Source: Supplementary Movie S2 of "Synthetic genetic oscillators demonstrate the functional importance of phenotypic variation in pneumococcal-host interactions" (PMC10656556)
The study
The authors take capsule production in Streptococcus pneumoniae (strain D39V) away from its natural regulation and put it under a synthetic CRISPR interference circuit in the chromosome, to test whether cell-to-cell variation in capsule matters. The circuit uses dCas9 and three extended sgRNAs connected in a ring, each repressing the next and one fluorescent reporter.

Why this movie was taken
It follows the CAPSUlator strain (VL4315), in which the capsule (cps) operon is placed with mScarlet-I under the same repression, so mScarlet-I (red) reports capsule operon expression. mNeonGreen (green in the paper; it may appear yellow here) and mTurquoise2 (blue/cyan) report the other two nodes; mixed colours suggest overlapping signals. Capsule itself is not stained. Cells grow at 34 °C with flowing medium in a mother machine, a microfluidic device with channels 1.7 µm wide, flanked by shallower side channels. Merged fluorescence, several channels side by side. Images were taken every 5 min; the printed clock (h:min) runs 00:00 to 23:30, about 10 min per movie frame. Scale bar 10 µm.

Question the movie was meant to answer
How do reporter colours, and the way cells fill the channels, behave over time in this strain?

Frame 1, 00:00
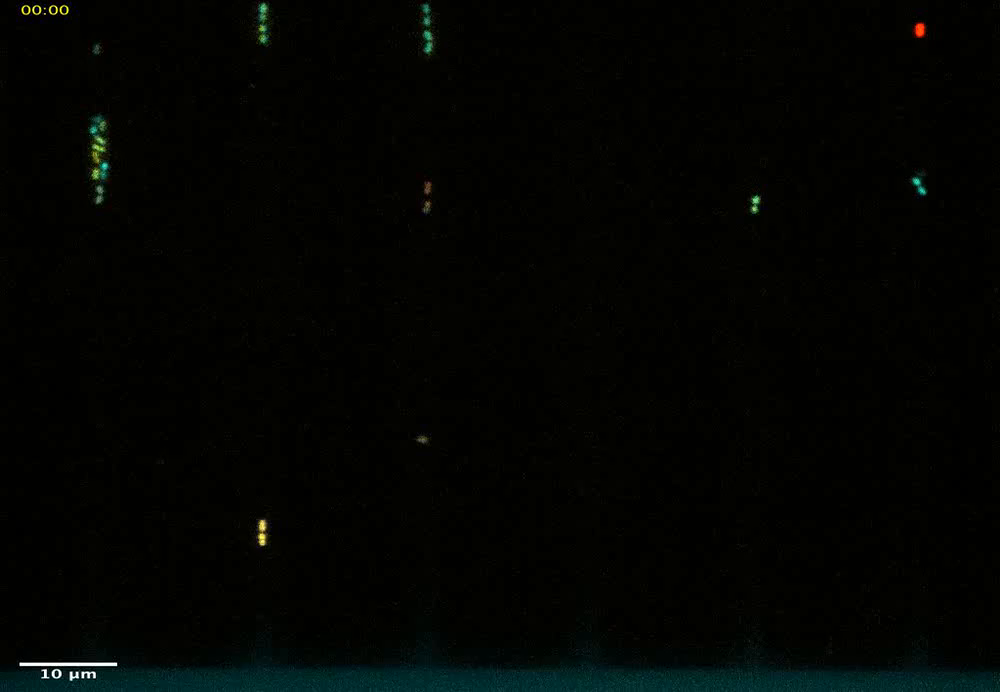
These pneumococci carry a three-node ring oscillator: dCas9, guided by one of three sgRNAs, blocks transcription of the next sgRNA and its reporter, and the third sgRNA represses the first. With an odd number of repressors no node can stay on indefinitely, so expression should pass around the ring. Reporter brightness lags behind promoter activity, because stable fluorescent proteins fade mainly as growth and division dilute them. In CAPSUlator, the cps operon shares mScarlet-I's repression, so capsule synthesis should be driven in turn, with surface polysaccharide probably lagging too. The narrow channels hold lineages in file while medium feeds them, letting the experiment ask whether reporter phase persists through divisions and whether packing changes with the capsule node.

At the start, the channels hold only a few founders, as single cells, pairs and short chains, and one channel appears empty. The founders are out of phase: one cell is dominated by mScarlet-I, implying active cps transcription, while one pair carries mostly mTurquoise2 and others show mixed signals, perhaps carryover between nodes. The largest group already mixes mNeonGreen- and mTurquoise2-rich cells, partly side by side. The glow at the channel mouths is probably medium fluorescence, not cells. A single frame cannot establish oscillation or capsule thickness.

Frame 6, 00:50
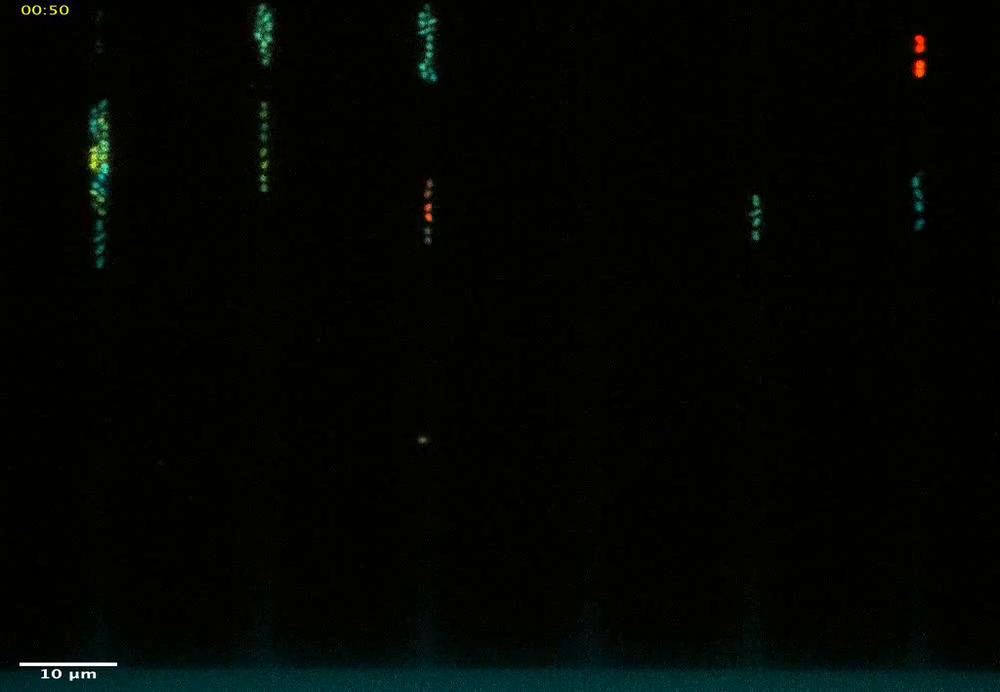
The founders are growing and dividing while keeping much of their reporter identity, as expected when stable fluorescent proteins are inherited and only slowly diluted. The mScarlet-I-rich founder yields two separated, similarly bright pairs in 50 min, so synthesis has probably kept pace with division and its cps operon is likely still on. The mTurquoise2-dominated pair becomes a short file of its own phase. The mixed founders in the third channel grow from two pairs to about six cell bodies, and one middle pair gains mScarlet-I, perhaps because that node is being derepressed.

The group near a channel mouth was carried deeper between 00:10 and 00:30, leaving one cell behind. Pneumococci are non-motile, so fluid movement probably did this. It grew into a file of about eight cells whose mScarlet-I and mNeonGreen both dimmed roughly threefold while mTurquoise2 fell much less, so growth is probably diluting two reporters while the third is still being made. The oldest large group lengthened while still mixing phases. One isolated spot did not grow, so it may be a dormant or dead cell. No full turn of the ring is visible yet.

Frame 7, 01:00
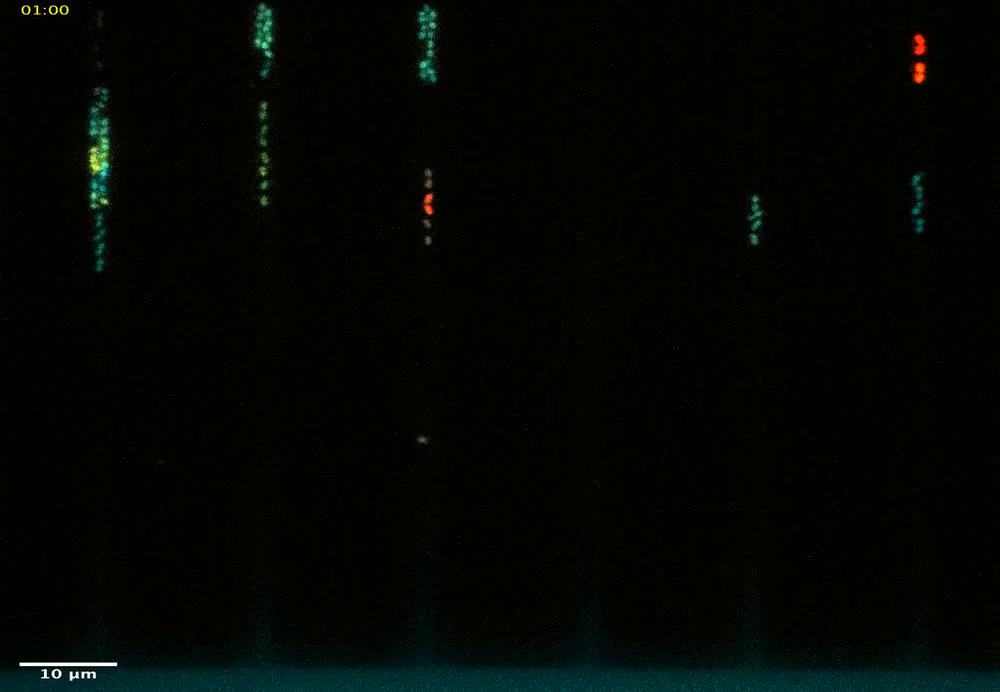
The clearest change is in the mixed chain, where cells within one file are diverging in circuit phase. Its two central cells elongate, and probably begin dividing, while their mScarlet-I becomes stronger relative to their neighbours. Growth alone would dilute the reporter, so synthesis is probably outrunning dilution, which supports the earlier idea that the cps node is being derepressed there. The cells on either side stay dim and mixed, so the switch is not synchronous along the chain. Small differences in inherited dCas9, sgRNA or reporter levels could explain this.

Elsewhere the cells mainly grow, with several files lengthening by roughly 8–15%. The mScarlet-I-rich pairs stay strongly in that phase, and the oldest group keeps its mNeonGreen-rich patch beside mTurquoise2-rich cells. Packing shows no clear link to capsule phase yet, and the isolated spot still has not grown.

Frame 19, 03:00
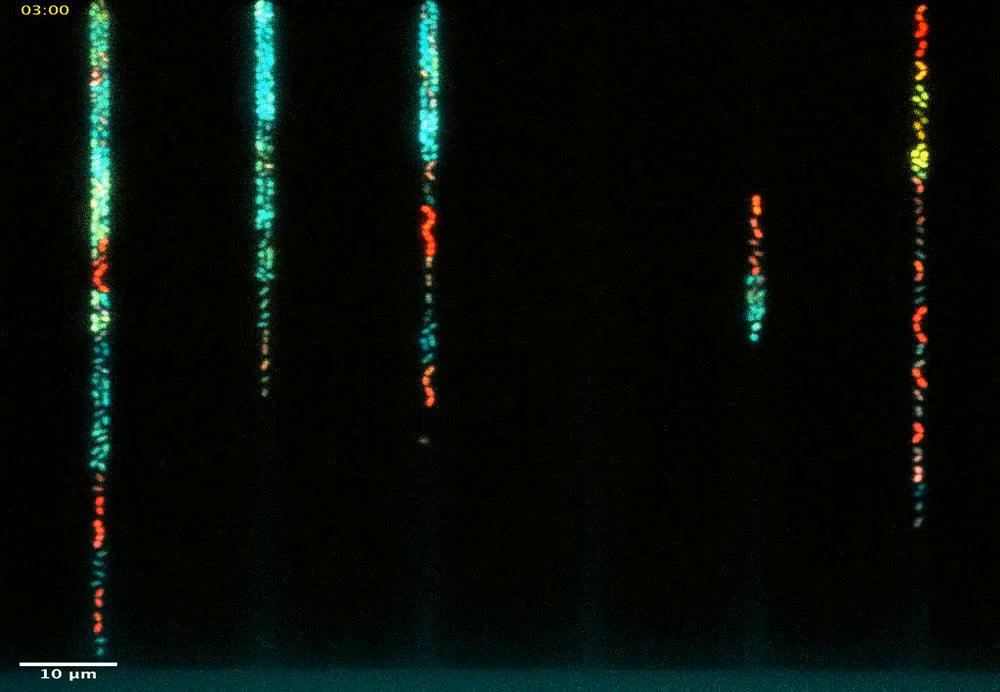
Individual lineages are now stepping through the ring, and their transitions suggest the order mTurquoise2, then mScarlet-I, then mNeonGreen, then mTurquoise2. Among the mScarlet-I-rich pairs' descendants, cells nearest the channel mouth shift through a mixed state to mNeonGreen while deeper siblings still hold mScarlet-I. In the mTurquoise2 file below them, several cells light up with mScarlet-I, so the cps operon is probably being derepressed there. In another channel, the mNeonGreen-tinged file turns towards mTurquoise2, and its tail then gains mScarlet-I. No single lineage has been followed round the whole ring, and close relatives are drifting out of step.

A packing link is emerging, where none was clear before: mScarlet-I-rich cells stay mostly in single or zigzag file, whereas many mTurquoise2-rich cells sit side by side. The new mNeonGreen cells also begin doubling up, as expected if capsule thins after cps shuts down. Dim single-file cells complicate this, since inherited capsule or simple lack of crowding could explain them.

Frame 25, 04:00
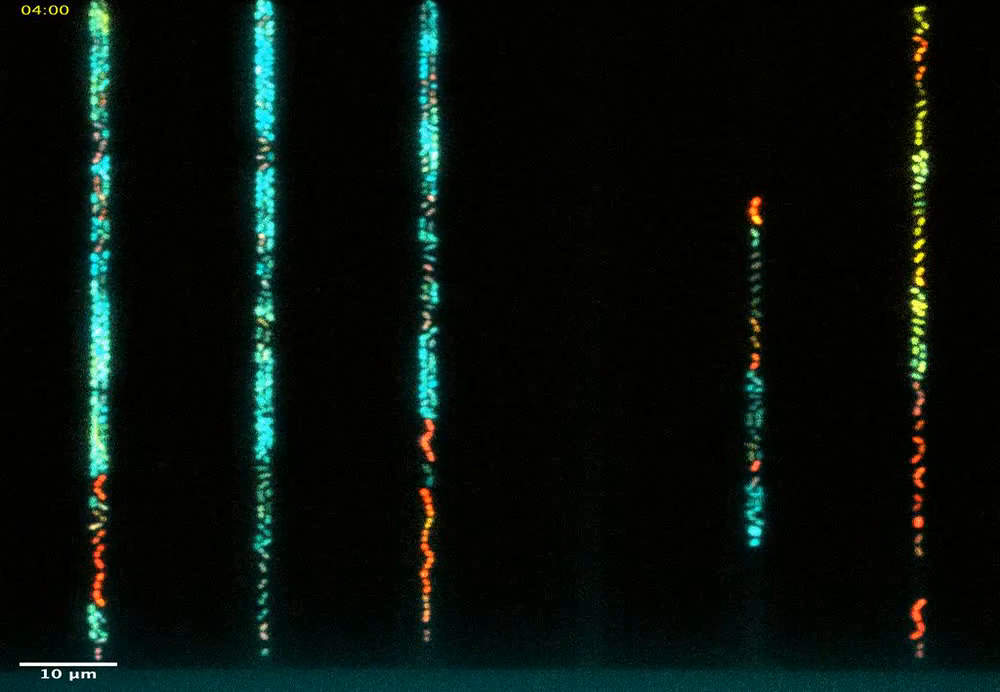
The ring keeps turning in the direction proposed earlier. In the lineage that began rich in mScarlet-I, the cells now switch to mNeonGreen, so cps transcription is probably being shut down there while old mScarlet-I is diluted. Nearer the mouth of the same channel, the descendants of the mTurquoise2-dominated pair brighten with mScarlet-I, as expected if their cps node is newly derepressed. In the oldest group, the mNeonGreen-rich stretch becomes mTurquoise2-rich. These are different lineages at different steps, not yet one complete cycle.

Growth now pushes most files to the channel mouths, and cells nearest the exit are lost. mScarlet-I chains lengthen but stay mostly in single file as they are carried outward, while mTurquoise2-rich cells remain side by side, strengthening the packing link. Mechanics also matter: mNeonGreen cells crowd together at 03:30, then spread out by 03:50 after cells leave the mouth, so pressure probably adds to any effect of capsule. The non-growing isolated spot disappears as its neighbours advance.

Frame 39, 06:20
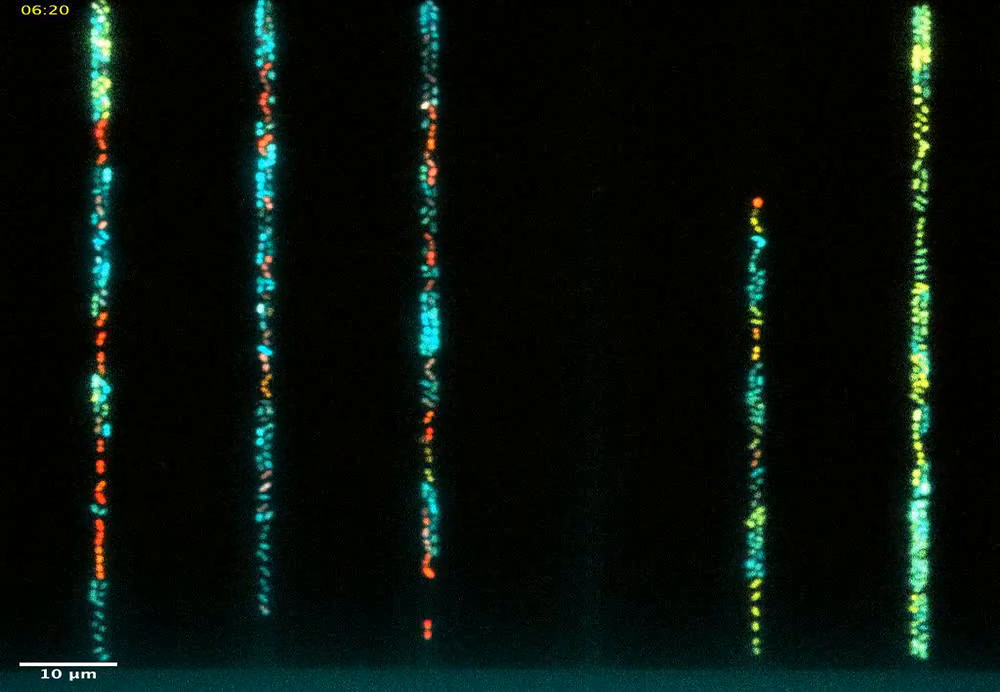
The lineage that began mScarlet-I-rich has now taken two consecutive steps round the ring. Its cells finish turning from mScarlet-I to mNeonGreen by about 04:50, then gain mTurquoise2 first in scattered stretches. The cps operon has therefore probably been repressed for several generations. The cells double up mainly during this later step, having stayed largely in single file while newly mNeonGreen. This lag fits inherited capsule being diluted by growth, although crowding could add to it.

In the three mTurquoise2-dominated channels, scattered mixed cells brighten into mScarlet-I-rich runs as their cps nodes are probably derepressed. These runs narrow to single file between wider mTurquoise2 stretches, so neighbours in one channel pack differently and whole-channel pressure alone is an unlikely cause. In the shorter lineage, mScarlet-I cells turn mNeonGreen while dim cells gain mTurquoise2; one cell at its deep end keeps mScarlet-I. Outflow keeps removing cells, including the earlier mScarlet-I chains near the mouths, and phases remain mixed among relatives.

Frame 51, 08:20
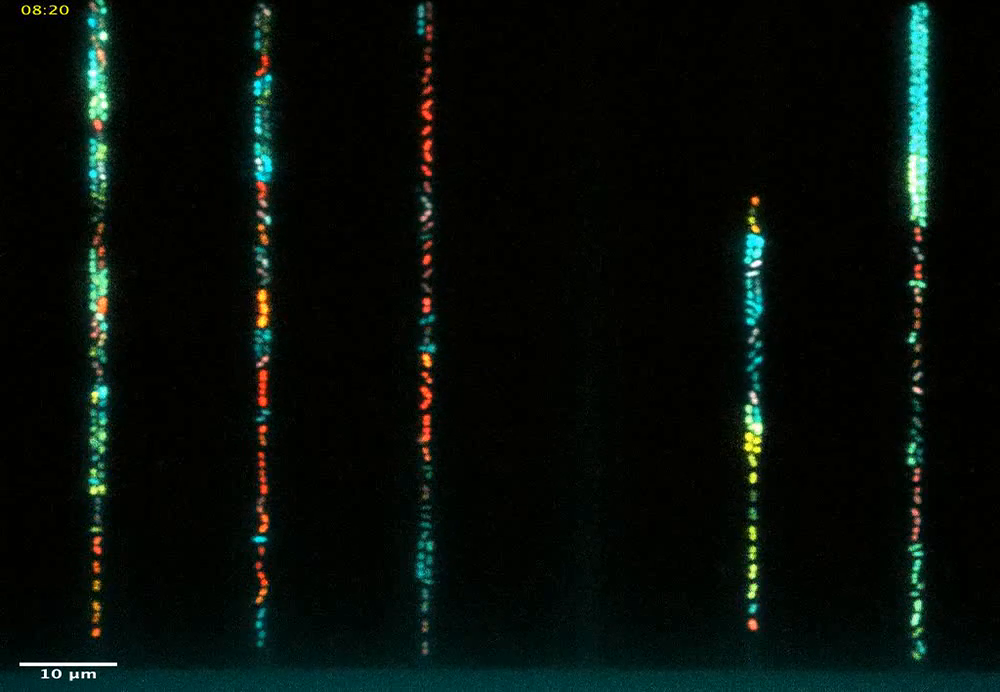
The lineage that began mScarlet-I-rich now appears to close the ring. Its crowded mNeonGreen/mTurquoise2 cells give way to a strongly mTurquoise2-rich deep end and, nearer the mouth, to descendants that regain mScarlet-I from about 08:00. That suggests a cycle of roughly eight hours in these outer cells, although no single cell was tracked; the deep relatives have not regained mScarlet-I, so theirs is longer.

The file outside the deep cells loosens abruptly between 07:20 and 07:30, when the share of cells lying side by side falls from about 90% to 60%, and it is mostly single file by 08:20, while the deep mTurquoise2 cells stay doubled up. The first drop is too fast for capsule to rebuild and comes as outer cells leave, so outflow probably caused it; returning capsule may help keep the cells apart afterwards. mScarlet-I-rich single-file runs also expand in two other channels. In the shorter lineage, cells turning from mScarlet-I to mNeonGreen begin doubling up, while more mNeonGreen cells ahead remain single file, so capsule loss again probably lags cps repression.

The retained mScarlet-I cell at that lineage's deep end barely grows, so lack of dilution probably explains its persistence.

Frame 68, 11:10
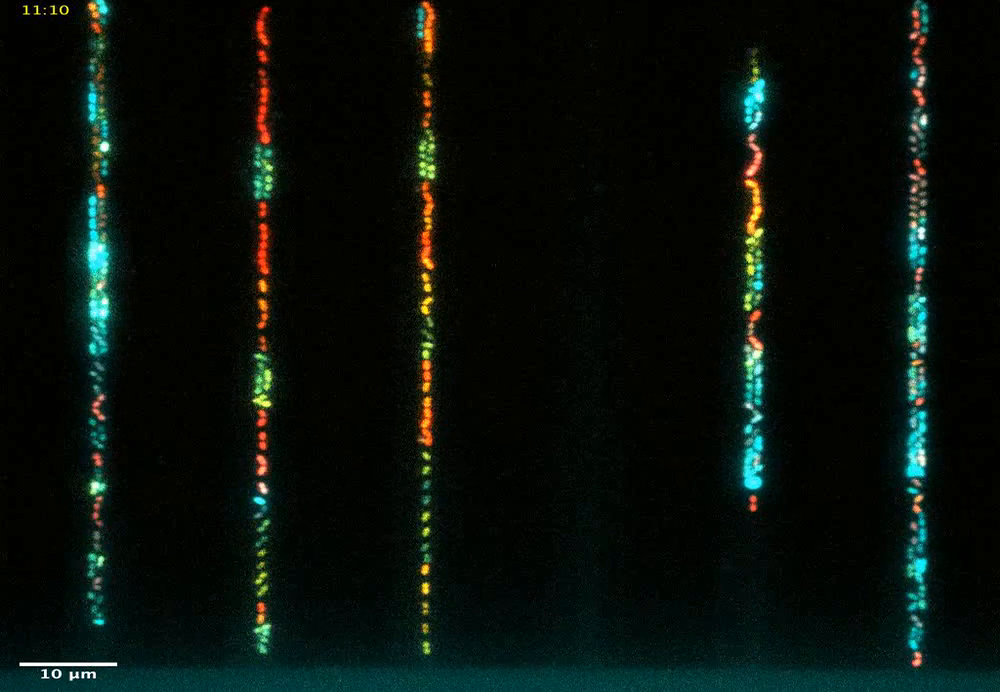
The ring keeps turning in the same order, but washout decides which phases stay. In the rightmost channel, the single-file descendants that had regained mScarlet-I are pushed out between 09:10 and 09:20, as the doubled mTurquoise2 stack behind them advances about 17 µm; growth alone cannot do that in 10 min, so stored pressure probably did. The deep mTurquoise2 cells then gain mScarlet-I from about 10:20, yet roughly 60% still lie side by side, so capsule restoration can apparently lag cps reactivation.

In the third channel, the mScarlet-I-rich run fills most of the file by about 09:20, then gains mNeonGreen from 10:10, so many relatives are probably shutting down cps within a couple of hours. Most stay single file, while one mNeonGreen patch doubles up, fitting slow dilution of inherited capsule.

In the short lineage, mixed mTurquoise2/mScarlet-I cells brighten into a winding mScarlet-I chain. A swollen, bright mTurquoise2 cell spans its channel. Between 11:00 and 11:10 the cells beyond it are mostly lost and the crowded cells behind it stretch about 14 µm deeper, while it stays in place. This looks like pressure released inwards behind a plug. The retained mScarlet-I cell had already dimmed without obvious division; bleaching is possible.

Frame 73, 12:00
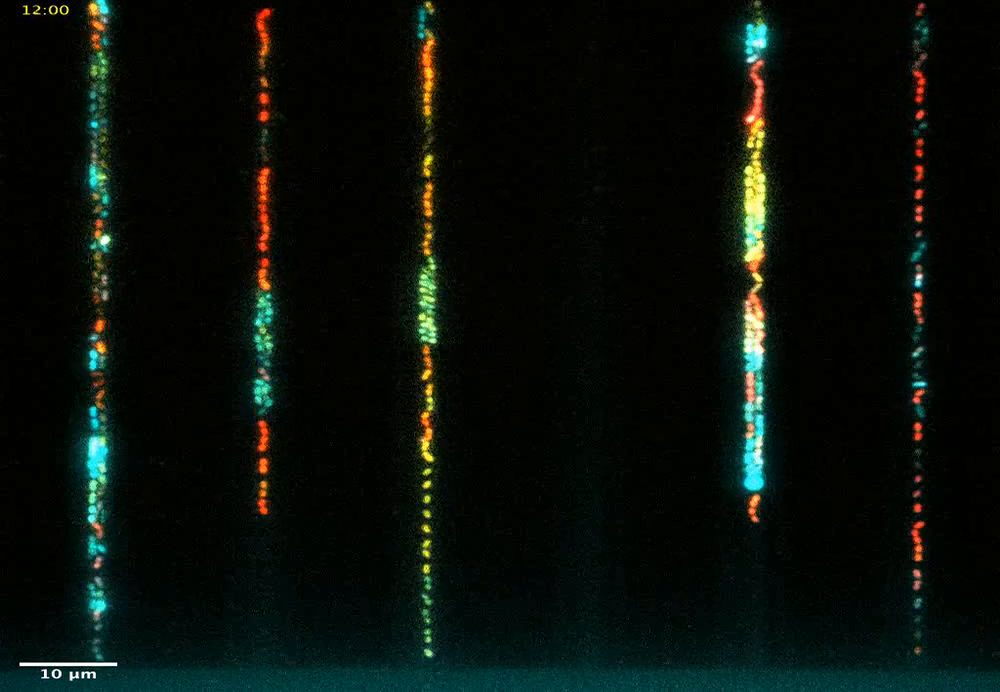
The rightmost lineage has gone from mTurquoise2-rich and crowded to mostly mScarlet-I-rich and single file within 50 min. At 11:30 its deep cells were already gaining mScarlet-I while about 70% lay side by side, so cps reactivation probably explains the reporter change. The separation is abrupt: deep cells spread between 11:30 and 11:50, and the doubled mTurquoise2 cells near the mouth, still there at 11:40, are gone by 11:50. Growth cannot clear that stretch in 10 min, and even dim and mTurquoise2 cells now sit singly, so sudden outflow probably did most of the loosening.

In the second channel, a doubled mNeonGreen patch expands and turns towards mTurquoise2 while mScarlet-I neighbours on both sides stay single file, the clearest support here for capsule-linked packing. In the third, mScarlet-I runs gain mNeonGreen, and the older mNeonGreen cells lie across the channel, some doubling.

The short lineage's mixed mScarlet-I/mNeonGreen cells become mNeonGreen-rich and double up. The swollen, bright mTurquoise2 cell near its outer end stays put as the lineage extends deeper, so it is probably obstructing outflow and adding pressure to any capsule loss.

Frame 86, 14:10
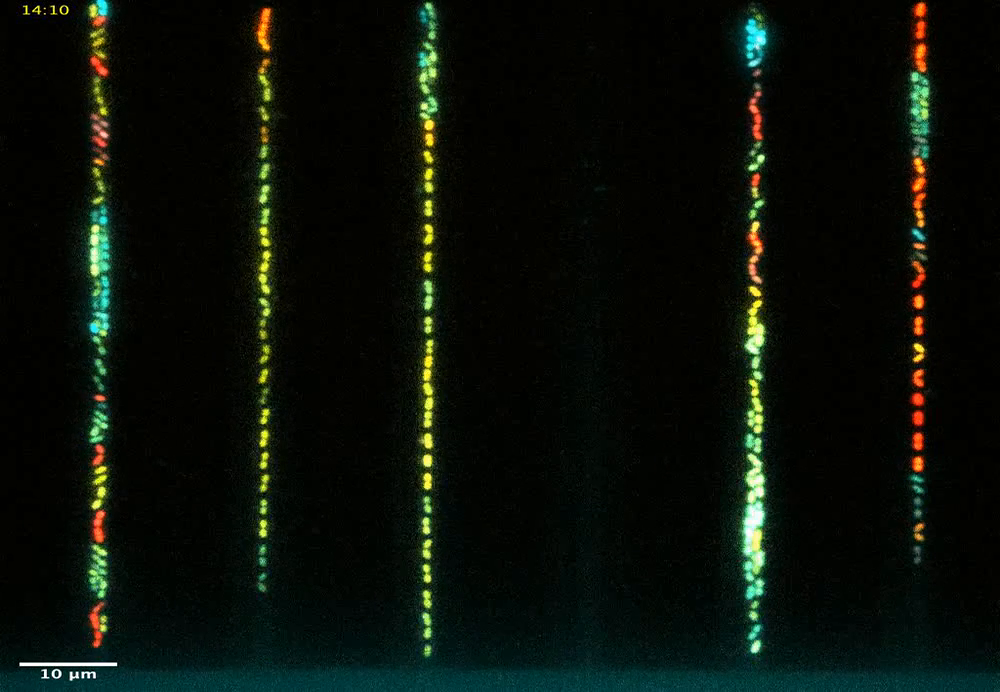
Deep mScarlet-I-rich cells in the second channel probably shut down cps, turning mNeonGreen-rich within about an hour. Their growing file pushes the doubled mTurquoise2-tinged patch and most mScarlet-I neighbours towards the mouth, so the channel changes phase through both switching and outflow. The third channel does the same slightly ahead, and many relatives now look nearly in step. Newly mNeonGreen cells stay single file, while mixed mNeonGreen/mTurquoise2 cells at its deep end double up, fitting lagged capsule loss.

The rightmost lineage brightens strongly in mScarlet-I as spaced pairs, yet a doubled mNeonGreen/mTurquoise2 patch expands between its single-file runs, again linking packing to local circuit phase.

In the short lineage, the bright, swollen mTurquoise2 cell is driven outward in steps at 12:20 and 12:50 and is gone by 13:00. The crowded cells behind it then reach the mouth and the deepest 20 µm loosens by 13:10, which supports obstruction as a contributor to packing. The mNeonGreen-rich outer half stays mostly two abreast until 13:50, so low capsule or remaining pressure probably holds it, and its middle part loosens by 14:10. The oldest group remains asynchronous.

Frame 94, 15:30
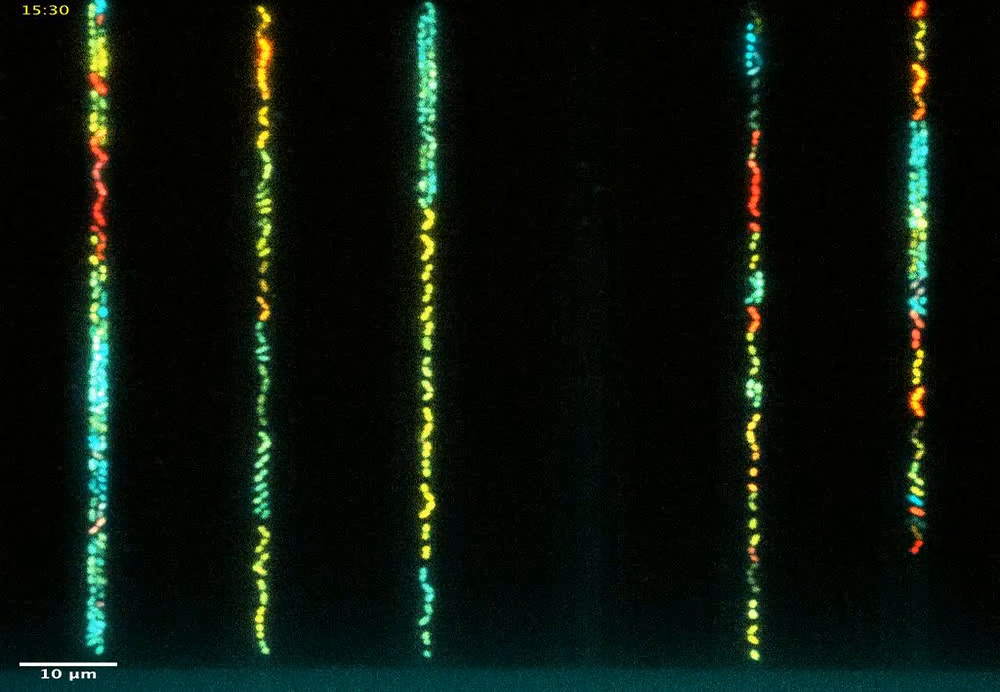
Cells in later, cps-repressed phases are now taking over more channel space. In the third channel, the doubled stretch at the deep end roughly doubles in length, to about 20 µm, and turns more mTurquoise2-rich. The rightmost lineage's doubled patch does much the same, while mScarlet-I-rich cells beyond it gain mNeonGreen or leave. Gradual growth of both patches beside single-file mNeonGreen or mScarlet-I cells supports local, lagged capsule loss.

The oldest group shows how mechanics add to this. Its mScarlet-I cells brighten as tilted cells pressed two abreast up to 15:20. By 15:30 the deep file has moved outward by about 7 µm, the mScarlet-I run has stretched from about 10 to 13 µm into a winding single file, and the mTurquoise2-rich outer cells, mostly single at 15:10, are packed to the mouth. Growth alone cannot do that in 10 min, so stored pressure was probably released outward. The mScarlet-I cells spread while the outer cells, probably low in capsule, were compressed. So mScarlet-I cells can be squeezed side by side, and they separate once there is room.

In the short lineage, the crowded outer patch exits between 14:20 and 14:40. The second channel's cells drift out of step.

